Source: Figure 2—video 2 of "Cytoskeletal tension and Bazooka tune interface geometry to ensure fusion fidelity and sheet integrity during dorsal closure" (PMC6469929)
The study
The authors film living Drosophila embryos during dorsal closure, when the right and left flanks of the epidermis meet and fuse at the dorsal midline over the intervening amnioserosa. They ask how the flanks are matched and how a continuous sheet is made, using live confocal imaging, measurements and genetic perturbations.

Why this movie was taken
It is part of the description of unperturbed fusion, viewed closely at the front where the leading-edge (dorsal most epidermal, DME) cells of the two flanks meet. The embryo carries sqh::Utrophin GFP, which reports actin (white on black). Single panel, dorsal-up view, with anterior to the left by the paper's convention. The methods describe projections of about 7–8 confocal slices for such zoomed views. The printed clock runs from 0.0 to 40.2 min; what event time zero marks is not stated. Yellow arrowheads were added by the authors to point at fusing DME cell interfaces. Scale bar 20 µm.

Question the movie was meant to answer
How are actin and the shape of the cell interfaces arranged along the meeting line of the two flanks, and do they change over time?

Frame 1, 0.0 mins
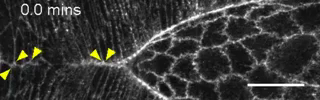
Two epidermal flanks are closing over the amnioserosa, and the anterior canthus, where they meet, is caught partway through zippering. Utrophin-GFP binds F-actin, so it reports the cortex of both tissues and the supracellular cable that the leading-edge (DME) cells build. From other work, amnioserosa contraction and cable tension draw the flanks together, while DME filopodia and lamellipodia match partners across the gap and new adherens junctions seal them. The movie asks what happens to actin and to interface shape once opposing cells touch.

Here the cable is strong and smooth along both free edges, which converge on the canthus. Anterior to it the flanks already touch, and actin continues along the seam as a thinner, patchier band, suggesting that the cable is remodelled after contact. Epidermal cells on both sides are narrow and stretched dorsoventrally, their lateral borders running toward the midline. The arrowheads compare young interfaces just behind the canthus, where the seam is nearly straight, with older ones further anterior, where it looks weaker and more kinked.

Amnioserosa cells ahead have wavy borders, probably from uneven or pulsed contractility, and are smallest near the canthus, consistent with apical constriction there. One frame cannot show whether they are shrinking.

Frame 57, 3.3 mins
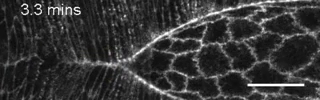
Over these three minutes, remodelling of the new contact is easier to see than zippering. The canthus stays beside the same DME lateral borders while the epidermis shifts slightly anteriorly, so few if any new cell pairs seem to have sealed. Just behind the canthus, the hazy actin band resolves into a thinner, patchier line that stays nearly straight. The two cables may be compacting into a shared junctional cortex, though a small focus shift could also sharpen the line.

The arrowheads, shown only early on, mark where lateral borders from each flank reach the seam. These endpoints do not line up across it, and the offset persists, so contact does not require exact end-to-end register. Further anterior, the older seam remains kinked and now includes an oblique stretch.

In the canthus, borders of the frontmost amnioserosa cells fade into diffuse signal, perhaps as these cells constrict or sink beneath the flanks; a single projection cannot separate ingression from defocus.

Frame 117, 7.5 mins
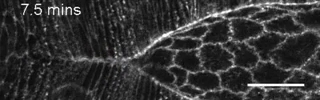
Zippering now advances modestly. The point where the flanks meet moves posteriorly by a few micrometres relative to the amnioserosa, so the actin-rich seam lengthens, probably by one or two DME cell widths. The new stretch is broader and fuzzier than the free cables, perhaps because protrusions overlap there before a compact junction forms. It stays nearly straight, with only slight waviness, so strong kinking does not follow contact within minutes.

The two cables differ near the canthus: one flank keeps a bright, continuous band, while the other becomes thinner and beaded. This could be local cable remodelling, but that flank also shifts and dims, so changing focus may contribute.

Frontmost amnioserosa borders first appear to end freely, then part of their outline disappears. Intact cell borders should not end blindly, so these probably dip out of the imaged plane, favouring descent beneath the flanks, though actin loss remains possible. Larger cells behind them mainly rearrange their wavy borders, without clear sustained shrinkage.

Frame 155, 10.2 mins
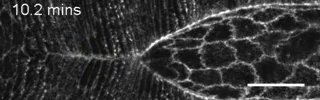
Zippering advances in a short step, then nearly pauses: the canthus moves posteriorly by a couple of micrometres during the first minute, then largely holds its place against the amnioserosa. The newest DME contacts look hazy at first. Actin along the slightly older seam ends as a thinner, dimmer line, supporting compaction of the two cables into a shared cortex, although focus may contribute. That seam remains nearly straight, with only fine waviness.

The arrowheads return to the DME contacts marked just behind the canthus at the start. Their lateral borders can be followed continuously: these contacts have drifted about 3 µm anteriorly, and new seam has formed behind them, so they now lie roughly 16 µm from the canthus instead of 7. Some border ends lie nearly opposite one another and others are staggered, with no clear realignment in under three minutes.

The cable that had looked beaded is bright and continuous again, so its earlier dimming was probably focus or a passing change rather than lasting disassembly. A frontmost amnioserosa cell near the other flank flattens toward the cable's direction, consistent with constriction or squeezing by the advancing edge. Hooked, incomplete borders persist at the canthus, so ingression remains only probable.

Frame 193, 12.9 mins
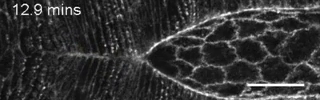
Zippering pauses again, then steps forward: the canthus holds for almost two minutes, and in the last minute moves about 1.5 µm posteriorly past the amnioserosa cells, roughly one DME cell width. Meanwhile both cables move inward along the opening, so the flanks also converge ahead of the contact point. Closure is therefore not simply zippering, and this narrowing probably brings the next DME cells within reach of each other.

Amnioserosa cells beside one cable become flatter as the flank advances, while those nearer the middle mostly keep their width. One jagged border in the middle straightens by the end, suggesting a local rise in tension. The frontmost pocket remains without a complete border, so ingression is still unproven.

Actin remains hazy at the newest contact, but is faint just anterior to it and stronger in an older patch. Cable remodelling is thus uneven rather than a steady decline with contact age, although focus may contribute. The newer seam stays nearly straight; further anterior it thins into curved cell outlines.

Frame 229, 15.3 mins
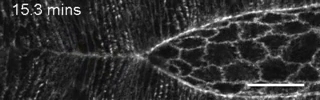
Zippering mostly pauses while the flanks keep converging. The contact point barely advances relative to the amnioserosa, but the opening narrows by roughly 2-3 µm along about the first 25 µm behind the canthus, as both cables move inward. Near the posterior edge of the view its width hardly changes; one cable drifts slightly outward there, but the other moves by about the same amount in the same direction, so this is shared tissue movement. The cables are straightening most where the opening tapers, which would fit cable tension or pulling by new adhesions at the canthus, though neither force is visible directly.

The frontmost pocket loses nearly all border signal early on, then borders return and outline small cells, including a nearly closed loop beside one flank. This corrects my earlier leaning toward ingression: these cells were still there, and their lost outlines were at least partly a reversible change in depth or focus. One cable dims and recovers over the same period, which supports that reading. A jagged border behind the pocket also straightens, probably as local tension rises.

The recently faint seam now carries a thin, nearly continuous actin line, still straight. Its weakness was therefore temporary or focal, which weakens my claim of uneven cable loss.

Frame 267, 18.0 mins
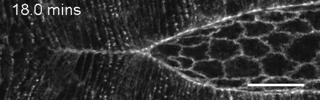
Closure now proceeds mainly by the flanks converging, with little zippering. The canthus gains about 1 µm at most, while the opening narrows by roughly 2 µm from just behind it to some 25 µm further back, both cables moving inward relative to the seam. The whole tissue also shifts by more than 1 µm toward one flank, so that flank's cable hardly moves inward in absolute terms, and the seam must be used as the reference.

Amnioserosa cells bordering both cables become slivers lying along them, while cells in the middle keep much of their area. The advancing flanks probably squeeze this outer row, though contraction of these cells themselves could do the same. In the middle, jagged borders fold and straighten at different times; one regains its zigzag before smoothing again, which favours fluctuating local tension over a lasting rise. The small frontmost cells still have outlines, again arguing against rapid ingression.

The seam keeps a thin, nearly continuous actin line and remains almost straight. At the contacts marked near the canthus at the start, the line departs from straight by only about 0.5 µm. At least 18 minutes after sealing, they have not yet developed the strong kinks seen further anterior.

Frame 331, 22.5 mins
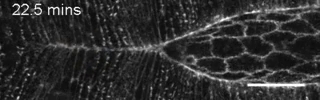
Zippering picks up again, mostly in one step at about 20-21 min. The canthus moves roughly 4-5 µm posteriorly, past amnioserosa cells that move much less, while epidermal borders along the older seam drift anteriorly by 3-4 µm, so the seam probably gains a few DME cell widths. The flanks converge more steadily, narrowing the opening throughout. Actin is thick and hazy at the newest contact and thinner just anterior to it, again suggesting compaction after sealing.

The small frontmost amnioserosa cell beside one flank shrinks progressively from an irregular loop to a tiny actin ring. Its steady shrinkage favours apical constriction, perhaps before delamination, over a focus change, but the cell has not yet disappeared.

The contacts marked just behind the canthus at the start, now about 30 µm anterior to it, become more stepped, with kinks near where lateral borders join them; the waviness there rises from about 0.5 to 0.7-0.8 µm. This is the same stretch that was nearly straight before, so its change of shape is real remodelling with contact age, although small. The arrowheads on it mark staggered borders, then nearly opposite ones, then staggered ones again. Matching therefore looks loose and may fluctuate as junctions adjust, though blurred border ends make true realignment uncertain.

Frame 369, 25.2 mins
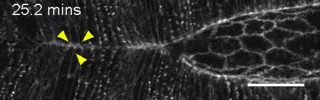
Zippering pauses while the flanks keep converging. The canthus holds nearly still against the amnioserosa, but both cables move inward, narrowing the opening just behind it by roughly 2 µm. The newest seam stays thick with actin and almost straight.

The contacts that sat just behind the canthus at the start of the movie now form a small zigzag. Two neighbouring lateral borders from one flank meet it at its peaks, and a border from the other flank meets the trough between them, as the arrowheads mark. This half-cell stagger persists throughout, weakening my suggestion that matching fluctuates here. Each lateral border probably pulls its junction toward its own flank, so offset borders would give a stepped interface, though tension is not measured. The zigzag is therefore something these cells have built up over about 25 minutes of contact, from an interface that was nearly straight.

The tiny amnioserosa ring disappears by 23.4 min. Delamination would fit its earlier shrinkage, but the adjoining cable and frontmost amnioserosa borders fade too, so the whole corner may have sunk out of the imaged plane. Cable disassembly there is likewise unproven.

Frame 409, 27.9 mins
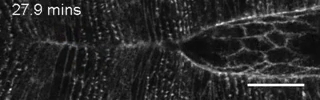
The canthus re-forms about 4-5 µm posterior to its previous apparent position, while the amnioserosa cells behind it scarcely shift. Some of this is probably true zippering, but one cable faded short of the junction until about 27 min, hiding the earlier contact point. That cable is now continuous to the canthus, so its faded end was a reversible change in depth or focus, not lasting disassembly. The flanks also converge by about 2 µm further back.

The frontmost amnioserosa outlines fade, mainly late, even as both cables sharpen beside them. These cells therefore probably lie deeper than the flank edges, consistent with sinking, though a shallower focal plane would look similar.

Actin at the recently formed seam becomes thinner and patchier, and the newest stretch is faint, so a thick band does not always mark new contact. The zigzag deepens slightly: one DME cell end now bulges as a rounded dome across the midline, and the line's departure from straight reaches about 1 µm, up from 0.6-0.7 µm. As lateral borders sharpen, they join it alternately from opposite flanks, roughly half a cell apart. The same cells are becoming more interlocked, although sharper focus may add to the change.

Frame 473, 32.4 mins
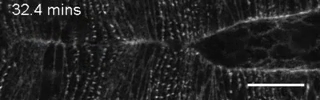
Zippering and flank convergence now run together, and zippering is steadier than before. The canthus advances about 5 µm posteriorly while amnioserosa vertices still visible early on barely move; over the same period the opening behind it narrows by roughly 2–4 µm. One cable fades at the canthus by the end, so the final contact point is approximate.

Amnioserosa outlines dim progressively, first near the canthus and then across most of the exposed tissue, while much of both cables stays sharp. This fits the amnioserosa lying below the flank edges, perhaps sinking, but a shallower focal plane remains possible.

Borders from both flanks along the old zigzag travel anteriorly together by about 5 µm, suggesting that the seam mechanically couples them. Their stagger persists, as the arrowheads mark: one DME cell ends in a rounded dome whose peak meets a border from the other flank, probably pulled outward there. The newest seam stays faint and nearly straight, without comparable interdigitation.

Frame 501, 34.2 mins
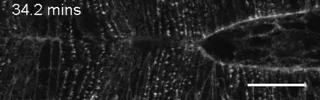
Zippering takes a short step, then stalls. Within about half a minute the canthus moves roughly 2 µm posteriorly past nearly stationary amnioserosa vertices, then holds. The cables barely converge further back, and their shared displacement there is mostly whole-tissue movement. Both cables are again continuous to the canthus, so some of the apparent advance may be the contact point becoming visible.

Amnioserosa outlines reappear by 33.0 min, so their earlier dimming was largely a change in focus or depth, not progressive sinking; only the pocket at the canthus stays dark.

Seam actin midway along the fused region fades to a dark, hazy band, while puncta in the cells beside it, probably apical actin of developing hairs, stay sharp. The junction there may lie in a groove below the imaged plane, though local actin loss would look similar.

At the old zigzag, the flanks drift anteriorly together and their borders still alternate. The domed DME cell end fluctuates slightly but keeps its peak at the opposing border, so interdigitation remains stable.

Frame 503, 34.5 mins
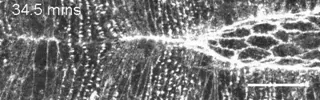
The abrupt change within 0.3 min is a reset of imaging depth and brightness, not an actin burst: signal rises across the whole tissue at once. The view now reaches the deeper amnioserosa, whose cells fill the canthus with complete outlines, smallest at the tip. My "dark pocket" was therefore intact tissue below the imaged plane, and its earlier darkness is no evidence of actin loss or delamination. The size gradient remains consistent with apical constriction near the canthus.

The midline gap also fills with a thick, continuous, nearly straight actin band running into both cables. This supports a groove over actin loss there, and corrects my description of the newest seam as faint. Further anterior the seam thins to a weak line, then strengthens at the old zigzag, where the domed DME cell ends persist.

The canthus appears about 2–3 µm further posterior, with one cable closer to the midline, but the depth change prevents calling this zippering.

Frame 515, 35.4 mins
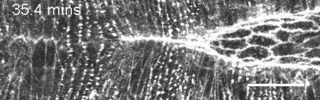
With imaging depth now steady, zippering is paused. The canthus stays beside the same small frontmost amnioserosa cells, moving no more than about 1 µm, and those cells persist rather than vanish. One cable moves inward by less than 1 µm near the canthus, carrying flattened amnioserosa cells with it.

The clearest change is in the amnioserosa further back. A broad cell with diffuse actin across its surface narrows dorsoventrally into a slanted lens, while a web of actin stays at its anterior end and its borders become distinct. Amnioserosa cells elsewhere contract through transient medial actomyosin foci, in cycles of 1.5-6 min (PMC4656187), so this is probably a contraction pulse, though tilt or residual depth change could contribute. Its direct neighbours scarcely shrink. Nearer the canthus, three cells, two of them beside the cables, lose about a quarter of their clear apical area, while others between them keep theirs. The constriction is therefore patchy rather than synchronous.

The thick recent seam stays straight. At the old zigzag, the interface thins and its scalloped outline sharpens while the borders drift anteriorly by under 1 µm together. The domed ends still alternate, so interdigitation is stable at this depth too.

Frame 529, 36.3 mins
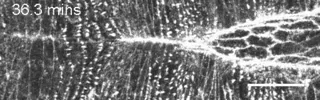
Zippering stays nearly paused while the flanks narrow the mouth of the canthus by about 1 µm. Most of this comes from one cable, which moves inward; the other shifts only slightly. The contact point barely passes the frontmost amnioserosa cells, so no clear new stretch of seam forms.

Those cells are being squeezed. The middle cell of the front group becomes flatter while keeping its length, and a sliver along the inward-moving cable fades to a narrow slit. Squeezing by the flank would explain this flattening better than uniform apical constriction, though both may act together. The tiny cell at the tip loses about a third of its clear surface and dims, but does not vanish, so delamination is still not shown.

The newest seam remains thick and straight. At the old zigzag, the domed DME ends lose contrast and the interface looks flatter, but the staggered lateral borders persist. Since cell outlines nearby fade as well, a small depth change is likelier than lost interdigitation.

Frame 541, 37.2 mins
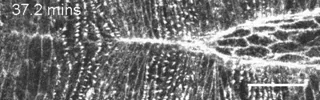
Zippering creeps: the small amnioserosa cell at the very tip of the canthus is closing. Its clear surface halves to about 1.5 µm² and its interior fills with actin signal until only a grey slit remains, while the larger cell behind it keeps its length. Apical constriction, perhaps before delamination, or the flank edges covering the cell would both look like this. The contact point gains at most about 1 µm, and the opening narrows only slightly.

Further back, a cell pressed against one cable loses about a third of its clear area as it flattens and gains diffuse actin. Along the other cable, a lens-shaped amnioserosa cell bulges slightly toward the midline as that cable barely moves, and the broad cell next to it becomes a little narrower. Such uneven exchange of shape suggests that contracting cells stretch their neighbours, so the outer row is not only squeezed by the advancing flank, although these last changes are below 1 µm.

At the old zigzag, the scalloped interface and its lateral borders become clear again, supporting a depth change rather than lost interdigitation. Both flanks drift anteriorly together by about 0.5-1 µm. The newer seam stays actin-rich and straight, so kinking still has not followed contact there.

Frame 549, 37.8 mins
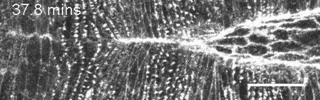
Zippering remains paused, and the clearest activity is in amnioserosa cells a little behind the canthus. The contact point holds beside the same frontmost cells. Both cables shift mainly in the same direction, so the flanks converge very little.

The cell flattened against one cable loses about three quarters of its remaining clear surface as actin spreads across it. Beside it, one mid-amnioserosa cell's clear area falls by about a fifth and shortens by up to 1 µm along the anterior-posterior axis, as actin fills its posterior end beside a bright web. Its neighbour nearer the other cable gains diffuse actin at its anterior end but keeps its area, and the lens-shaped cell along that cable also turns greyer. These patches are probably local medial actin assembly with contraction, since other cells keep dark, clear surfaces, although tilt could mimic some of it. Actin alone does not show that myosin is pulling.

The newer seam stays thick and straight. The old zigzag's scallops blur slightly, but its staggered lateral borders stay in place.

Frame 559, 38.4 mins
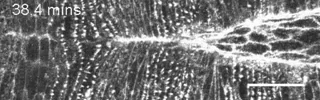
Zippering stays slow, but the small amnioserosa cell at the tip of the canthus now loses the last of its clear surface, leaving a faint grey strip between the cables. The next cells keep their places just behind it. Near the canthus the opening narrows by up to about 1 µm, mostly because one flank moves inward, so convergence continues on a scale that is easily hidden by the shared drift of the tissue. The tip cell may have constricted and begun to delaminate, or been covered; the projection cannot separate these.

The bright actin web behind the frontmost cells fades, leaving a greyer patch where the cell against the cable had been clear. In other work, medial actomyosin foci coalesce and disperse within each oscillation (PMC4656187), and this loss fits such turnover. The mid-amnioserosa cell that had been shortening loses only a little more clear area and stays dark inside, so the pulse is not tissue-wide.

The small cell beside the web loses about 1.4 µm of clear length, mostly early and at its anterior end, then holds. The cable edge may be covering it, or its surface may be constricting.

The thick seam remains straight, and the old zigzag keeps its staggered borders.

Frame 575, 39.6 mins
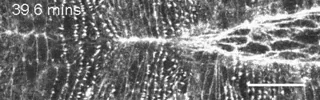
The flanks keep closing on the canthus while the contact point itself advances little. The opening just behind it narrows by a little over 1 µm, and the site of the lost tip cell fills completely with actin, so the two cables now nearly touch there. The next amnioserosa cells still mark the end of the opening.

In the amnioserosa, the mid-tissue cell that had been shortening now loses more of its clear apical area as diffuse actin spreads across it, mainly after 39.0 min. The larger cell beside it stays clear. Such a local, staggered change fits another medial actin pulse better than a general depth change, though tilt remains possible.

At the canthus, the thick actin convergence resolves into several fine, nearly parallel strands. What I called one thick band near the canthus may therefore be both cables plus compressed amnioserosa borders, not yet a single shared cortex.

At the old zigzag, borders drift anteriorly together by under 1 µm and keep their stagger. One flank's lateral borders become traceable farther ventrally, while a curved actin outline there changes from frame to frame; changing depth or a cell moving beneath the epidermis could explain it.

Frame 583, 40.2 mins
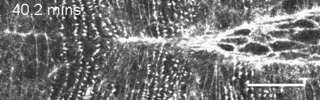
Zippering remains close to paused at the end of the movie: the contact point stays beside the same frontmost amnioserosa cells, the cables barely move in this last interval, and the strands at the canthus stay unresolved into one line. Local amnioserosa activity continues. The recently shortened cell fills further with diffuse actin, while its larger neighbour remains clear, so its pulse has not yet subsided. The small cells pressed against the cables hardly change.

Under one flank, the curved actin outline sharpens into a continuous edge, and its anterior end shifts posteriorly by about 3-4 µm while the epidermal borders hold still. That independent motion favours a separate migrating cell, perhaps a hemocyte, over changing depth alone.

The old zigzag keeps its steps and staggered lateral borders, while the newer seam is still thick and straight. Because the zigzag is the stretch that lay next to the canthus, nearly straight, at the start, this movie does follow one set of contacts into an interlocked pattern. The younger seam probably has yet to make that change.

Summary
Two epidermal flanks close over the amnioserosa. Actin cables line the leading-edge (DME) cells, and opposing cells become joined from the anterior canthus backward. In other work, cable tension and amnioserosa contraction drive the flanks together, but forces were not measured here.

The contact point advanced in a stop-start way: modest steps at about 3-15 min, almost no advance until about 20 min, a step of about 4 µm at 20-21 min, and a further run at 28-32 min. It moved roughly 25 µm in the field by 32.4 min, with some tissue drift and focus error, while the sealed epidermis drifted anteriorly. The flanks converged more steadily: at one place behind the starting canthus the opening narrowed from about 25 µm at 12.9 min to 10 µm at 30 min. After 35 min the contact point slowed to a near pause, but the flanks still narrowed the front of the opening, from about 12 to 8 µm between 34.5 and 40.2 min. The tip amnioserosa cell lost its clear surface, and other amnioserosa cells showed local actin changes.

Imaging depth and brightness were reset at about 34.5 min. Deeper amnioserosa cells reappeared then, so earlier fading did not prove ingression or actin loss.

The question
Yes, interface shape changes over time. The contacts arrowed about 7 µm anterior to the canthus at 0.0 min can be followed by their lateral borders, in both flanks, to the zigzag arrowed at 25.2 min and later. They began as a hazy, nearly straight band (waviness about 0.6 µm, about 0.5 µm at 15-18 min), became stepped from about 21 min, and formed rounded, alternating cell ends by 27-32 min (about 1 µm). Lateral borders from opposite flanks then met the line roughly half a cell apart, and this persisted to 40.2 min. Interlocking therefore develops over tens of minutes after contact. Blurred border ends leave open how far the borders also slid relative to each other.

Actin is strong in the free cables and young seam. In single frames after 34.5 min, seam sealed after about 8-10 min is still a thick, straight band, whereas older contacts are thinner or almost unmarked. This supports clearance with age, but the decline is not uniform: the zigzag keeps a clear line while the slightly younger stretch behind it is weaker. Changing focus makes intensity comparisons across time unreliable.

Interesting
1. Contact-point advance and flank convergence are partly uncoupled (15.3-20 and 25.2 min): the opening keeps narrowing while the contact point waits, then steps. Sealing may be limited by adhesion rather than by how fast the flanks approach. I am fairly confident of the uncoupling, less of the cause, because focus sometimes hid the contact point. Volume imaging with a cadherin marker, plus laser cuts to the cable or amnioserosa, could test it.

2. Neighbouring amnioserosa cells lose clear area at different times (34.5-40.2 min). One cell against a cable goes from about 23 µm² to none as actin fills it, a mid-tissue cell loses more than half, and a larger neighbour stays unchanged. These are probably medial contraction pulses, which elsewhere cycle every 1.5-6 min (PMC4656187), added to lasting constriction and squeezing by the flank. Confidence is moderate because tilt can mimic them. Imaging myosin, actin and membrane together in three dimensions would test this.

3. Rows of actin puncta become prominent in epidermal cells beside the seam, rising gradually before the depth reset (compare 0.0 with 32.4 min). They may be early hair-forming actin; other work scores initial dorsal hairs in closing embryos (PMC7665897). Cells would then begin apical differentiation while fusion continues. Confidence is low to moderate, since focus drifted and tissue moved through the region. Longer imaging until hairs form, with fixed depth and a membrane marker, would identify them.

